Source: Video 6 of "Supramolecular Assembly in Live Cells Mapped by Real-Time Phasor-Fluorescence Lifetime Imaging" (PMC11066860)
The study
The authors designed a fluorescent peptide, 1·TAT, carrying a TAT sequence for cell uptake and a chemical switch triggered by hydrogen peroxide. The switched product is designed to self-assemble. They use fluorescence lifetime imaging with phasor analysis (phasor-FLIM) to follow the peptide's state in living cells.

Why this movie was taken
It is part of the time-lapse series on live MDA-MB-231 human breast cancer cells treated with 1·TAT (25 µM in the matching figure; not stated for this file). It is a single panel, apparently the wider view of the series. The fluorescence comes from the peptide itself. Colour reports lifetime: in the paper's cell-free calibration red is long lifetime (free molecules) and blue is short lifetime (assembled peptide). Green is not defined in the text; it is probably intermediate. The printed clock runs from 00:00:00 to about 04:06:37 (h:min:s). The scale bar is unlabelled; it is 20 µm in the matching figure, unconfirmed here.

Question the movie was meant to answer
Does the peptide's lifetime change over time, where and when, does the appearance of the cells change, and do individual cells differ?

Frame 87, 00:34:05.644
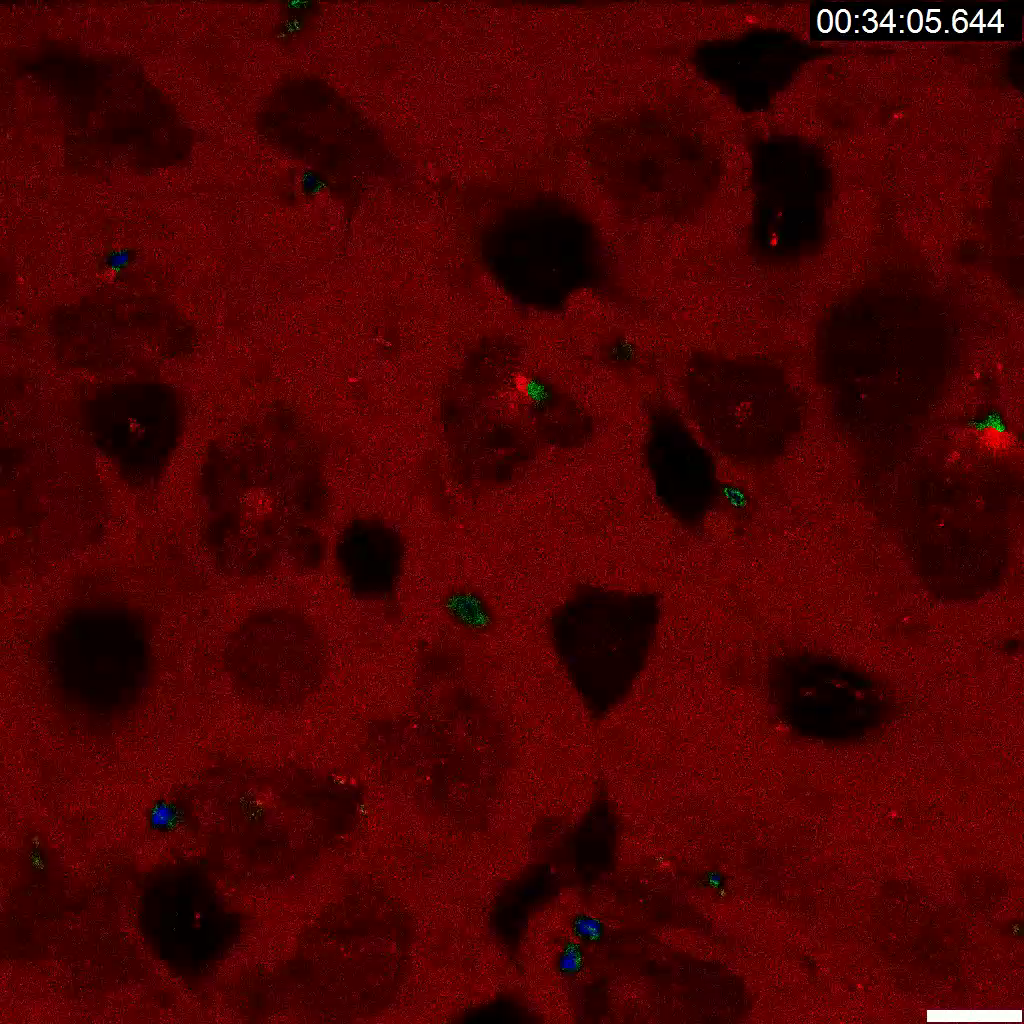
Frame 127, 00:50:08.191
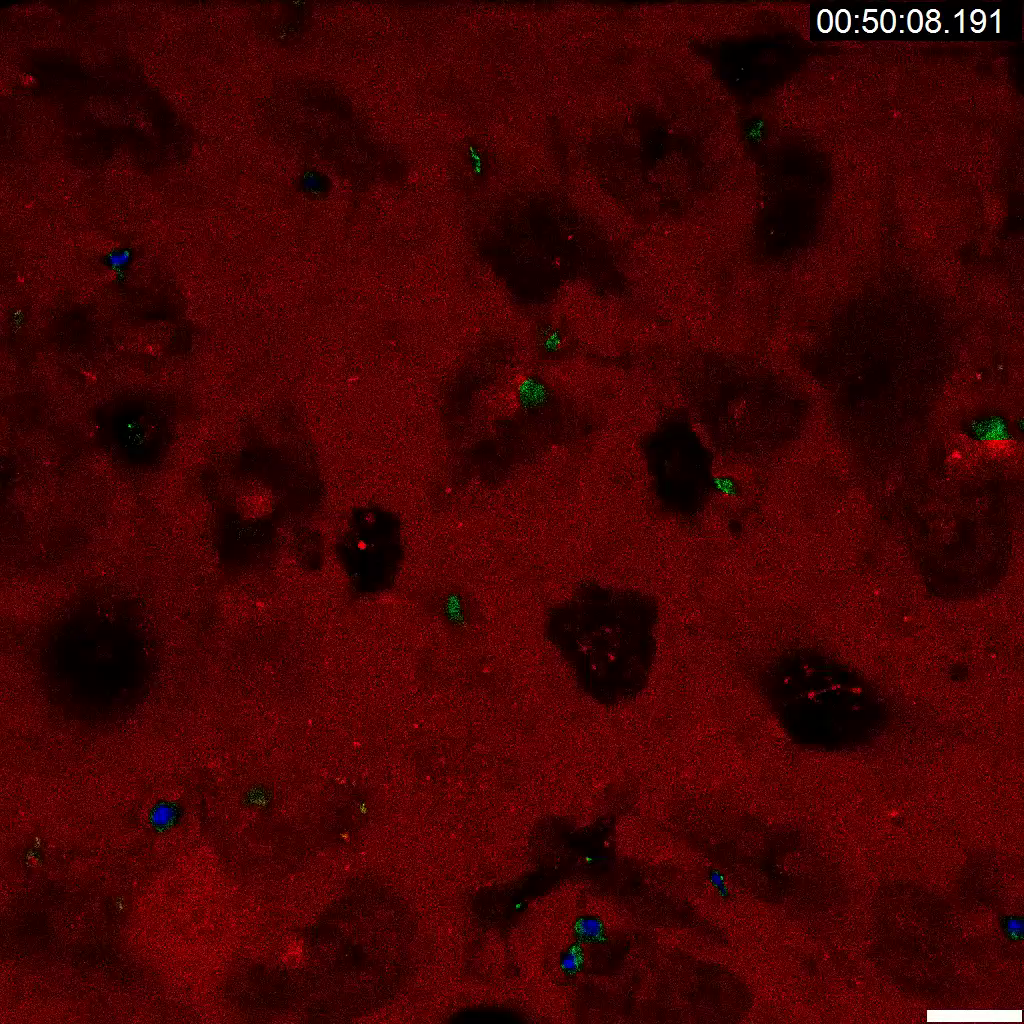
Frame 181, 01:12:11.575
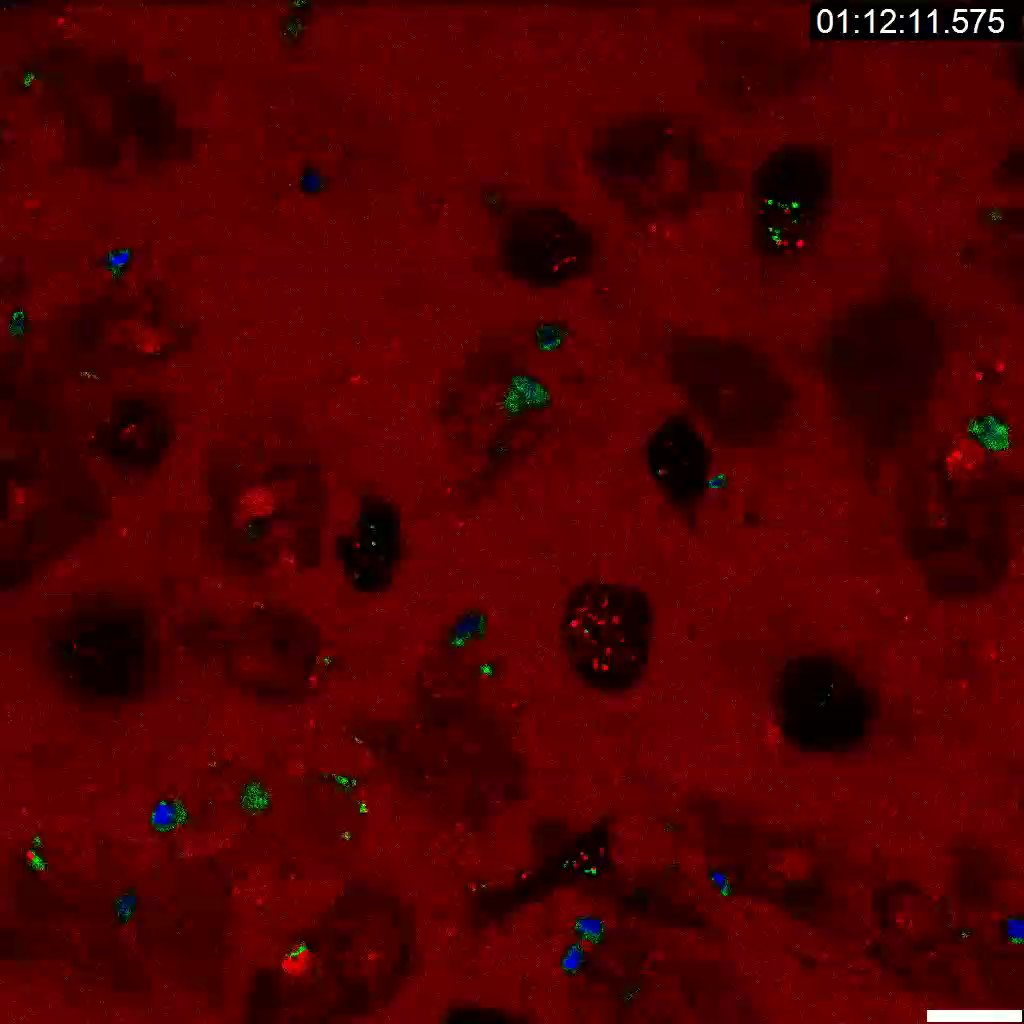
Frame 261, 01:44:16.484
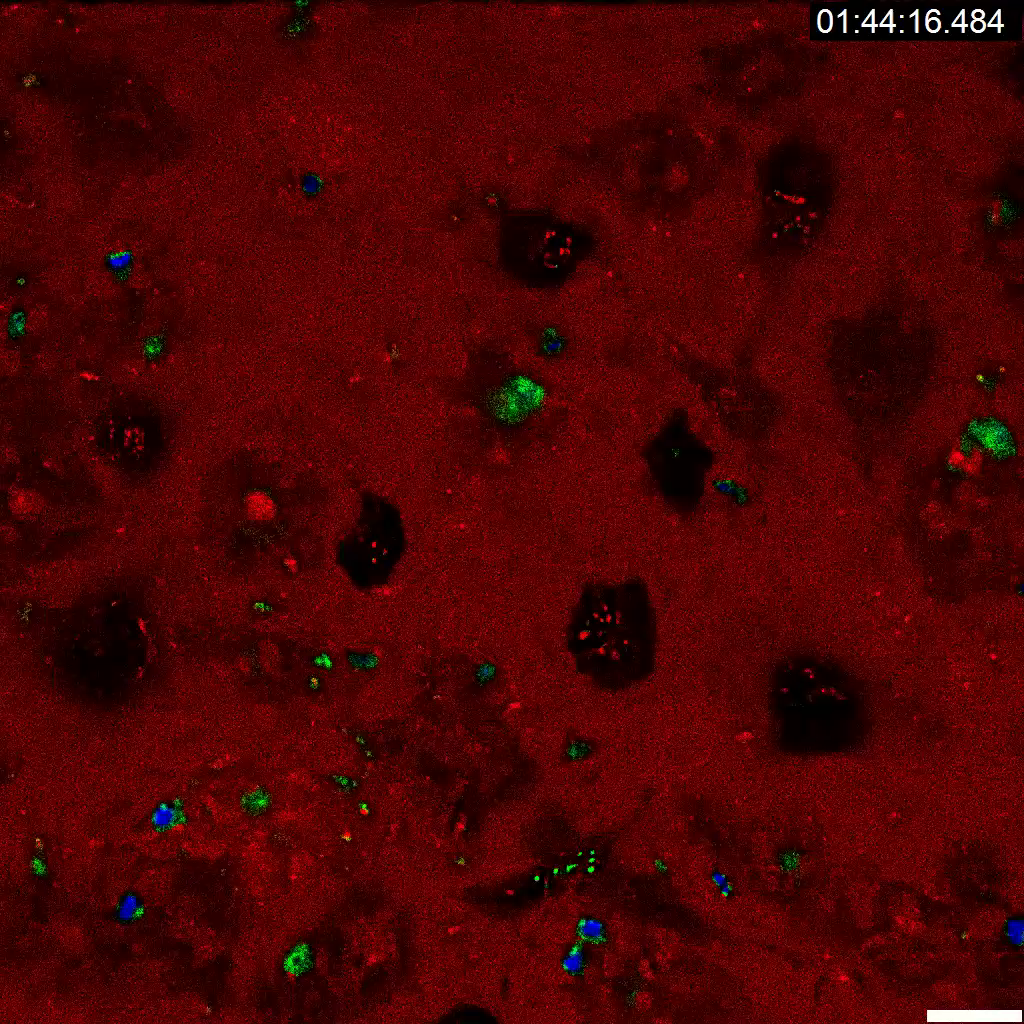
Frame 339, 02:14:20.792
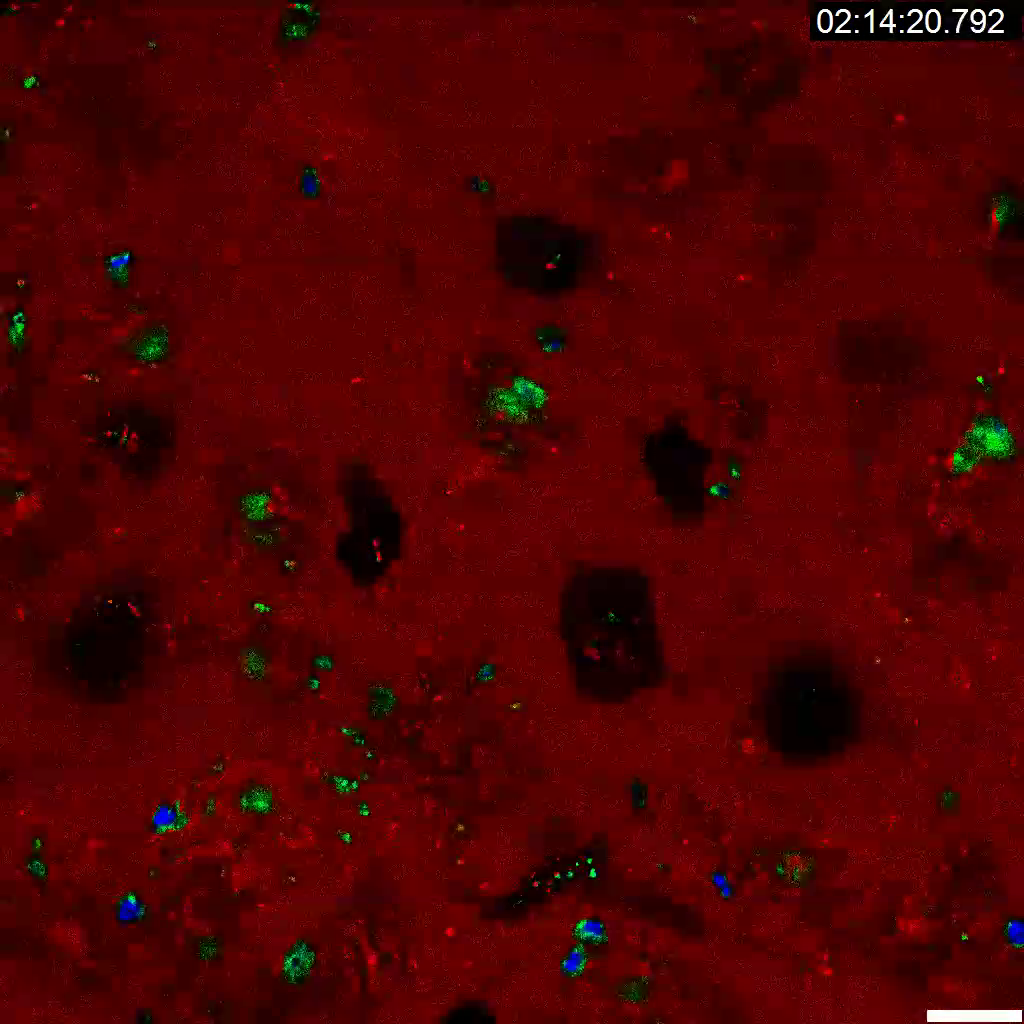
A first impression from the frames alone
Stored free-state peptide waits for very different times before its lifetime shortens. Frames: patches first accumulate as long-lifetime material. The one above the central cell gains an intermediate part by about 32 min. The bottom patch stays almost wholly long until about 82 min, then turns nearly all intermediate within about six minutes. The left patch stays mostly long past 1:44 and is mostly intermediate only near 2:14-2:26, with reversals. Inference: variable lag followed in one case by a rapid switch resembles nucleation-limited assembly in small isolated compartments, rather than a uniform chemical rate. Different local peroxide, pH or concentration could do the same.

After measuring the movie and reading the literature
Peptide patches change lifetime class at different times
In one recording of cancer cells, 16 of 28 larger peptide patches sat in the 'free' lifetime class for 6 to 86 minutes before turning 'intermediate', but the colours are hard cut-offs, so an apparent sudden switch may be slow drift crossing a line.

What could not be tested comes first: the raw phasor positions, depth, seeding and a second recording are unavailable, so no mechanism is shown.

Peptide patches do change lifetime class at different times. The patch above the large central cell gathers red, long-lifetime material from about 20 min and is essentially all green by 60 min. The bottom patch appears at about 48 min, keeps a steady red area and brightness until 80 min, then turns green. The left patch first shows green at 88-100 min and is mostly green at 144-152 min. Among 28 larger patches in this one field, 16 show a red stage first, lasting 6-86 min; 12 show none by my rule.

Two details need correcting. The bottom change rises to about 96% by 86 min, falls back to about 42% at 88 and completes at 94, so it takes 12-14 min rather than six; in the cropped copy it looks less complete. The left patch never settles. Patches flicker almost independently, although local focus or movement may add to reversals.

The nucleation reading is not supported. The colours are hard gates: the source figure shows a continuous phasor streak cut by three circles, and photons outside are dropped. By my measurement red covers only about the first 11% of the path. A toy model with steady drift yields a long red wait and then a change lasting minutes; this shows gating suffices, not that drift was steady. More telling, a barrier followed by fast growth predicts that late patches still finish quickly. Instead 0 of 10 patches with red stages of 16 min or more reach blue, against 4 of 6 with shorter ones, despite at least 98 min remaining. This comparison was made after seeing the data, and dwell depends on the rule. It suggests patches that are slow throughout.

Some measurements go the other way. Six of the 11 patches that reach blue do so within 20 min of turning green, so a single slow rate is excluded. The bottom plateau fits a lag, and cell-free aggregates also appear staggered, though without a red precursor.

The source already displays the stagger: in Figure 4 one patch turns by 30 min while the bottom one is red at 1:00 and green at 1:30. The authors attribute differences between cells to efflux. Delayed lifetime shortening of endocytosed peptide is known for amyloid-beta. New here are only timings for patches in one recording. Several figures, including Figure 3, were not opened. Ungated phasor tracks per patch would decide between drift and lag.

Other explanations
1. Nucleation-limited lag then fast growth, about 8-10%. For: dwell CV 0.83; bottom plateau and flip; 6 of 11 fast green-to-blue changes; cell-free aggregates staggered over 208-284 min in one bath. Against: 0 of 10 long-dwell patches reach blue; reversals; gradual right patch; 12 of 28 with no red stage. The patches are micrometres across and comparable fluorescent spots in CLEM are clusters of many particles, so single compartments are not resolved. Red and green form coherent domains (bottom: 10-12 contacts at 82 and 88 min versus 523-615 shuffled), weak evidence because black excluded rims and smoothing also lower contacts.
2. Cell differences in uptake, efflux, peroxide or pH, compatible with the best explanation and about 45% as its cause. The authors favour efflux. Not measured.
3. Refocusing or patch movement, about 15% as main cause, likely contributor to reversals. Methods use adaptive focus each frame. Colour follows background flicker in some patches (r up to 0.64), not most.
4. Frame-wide colour or codec jitter, under 5%: no meaningful synchrony; the 82-94 min change and 88 min reversal also appear in the crop.
5. New free peptide diluting the signal explains the late red return in the left patch: plausible, as red area and brightness rise.

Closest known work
Nearest opened: PMC11066860 (source): same data, stagger visible in Figure 4. Left as new: per-patch timings and the link between dwell and completion, from one field.
PMC4067742 (opened at keyword passages): labelled amyloid-beta is endocytosed, retained in lysosomes, and its lifetime falls; Abeta(1-40) shows a lag, Abeta(1-42) none. Same: delayed lifetime shortening of endocytosed peptide. Differs: amyloid, over 48 h, mean lifetimes in the passages read, not patch-by-patch.
PMC9729209 (opened at keyword passages): phasor FLIM of alpha-synuclein seeding in cells; no comparable lag per compartment in those passages.
PMC12224938 (opened at keyword passages): same cell line, another pro-assembling peptide; the lifetime change is of MitoTracker.
PMC12811659 (opened, no keyword match).
Not opened, search listings only: PMC9342958 (nucleation barrier giving a switch in cells); PMC4498454 (lag phase review).

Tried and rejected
First ROIs for the central and right patches were misplaced and corrected in a check. Frame-wide colour jitter was tested and rejected as the main cause. Logistic fits were unreliable for small spots contaminated by background, so spots under 300 px were dropped in a check. Video 5 was rejected as an independent repeat. The contact-count test is kept only as weak evidence.

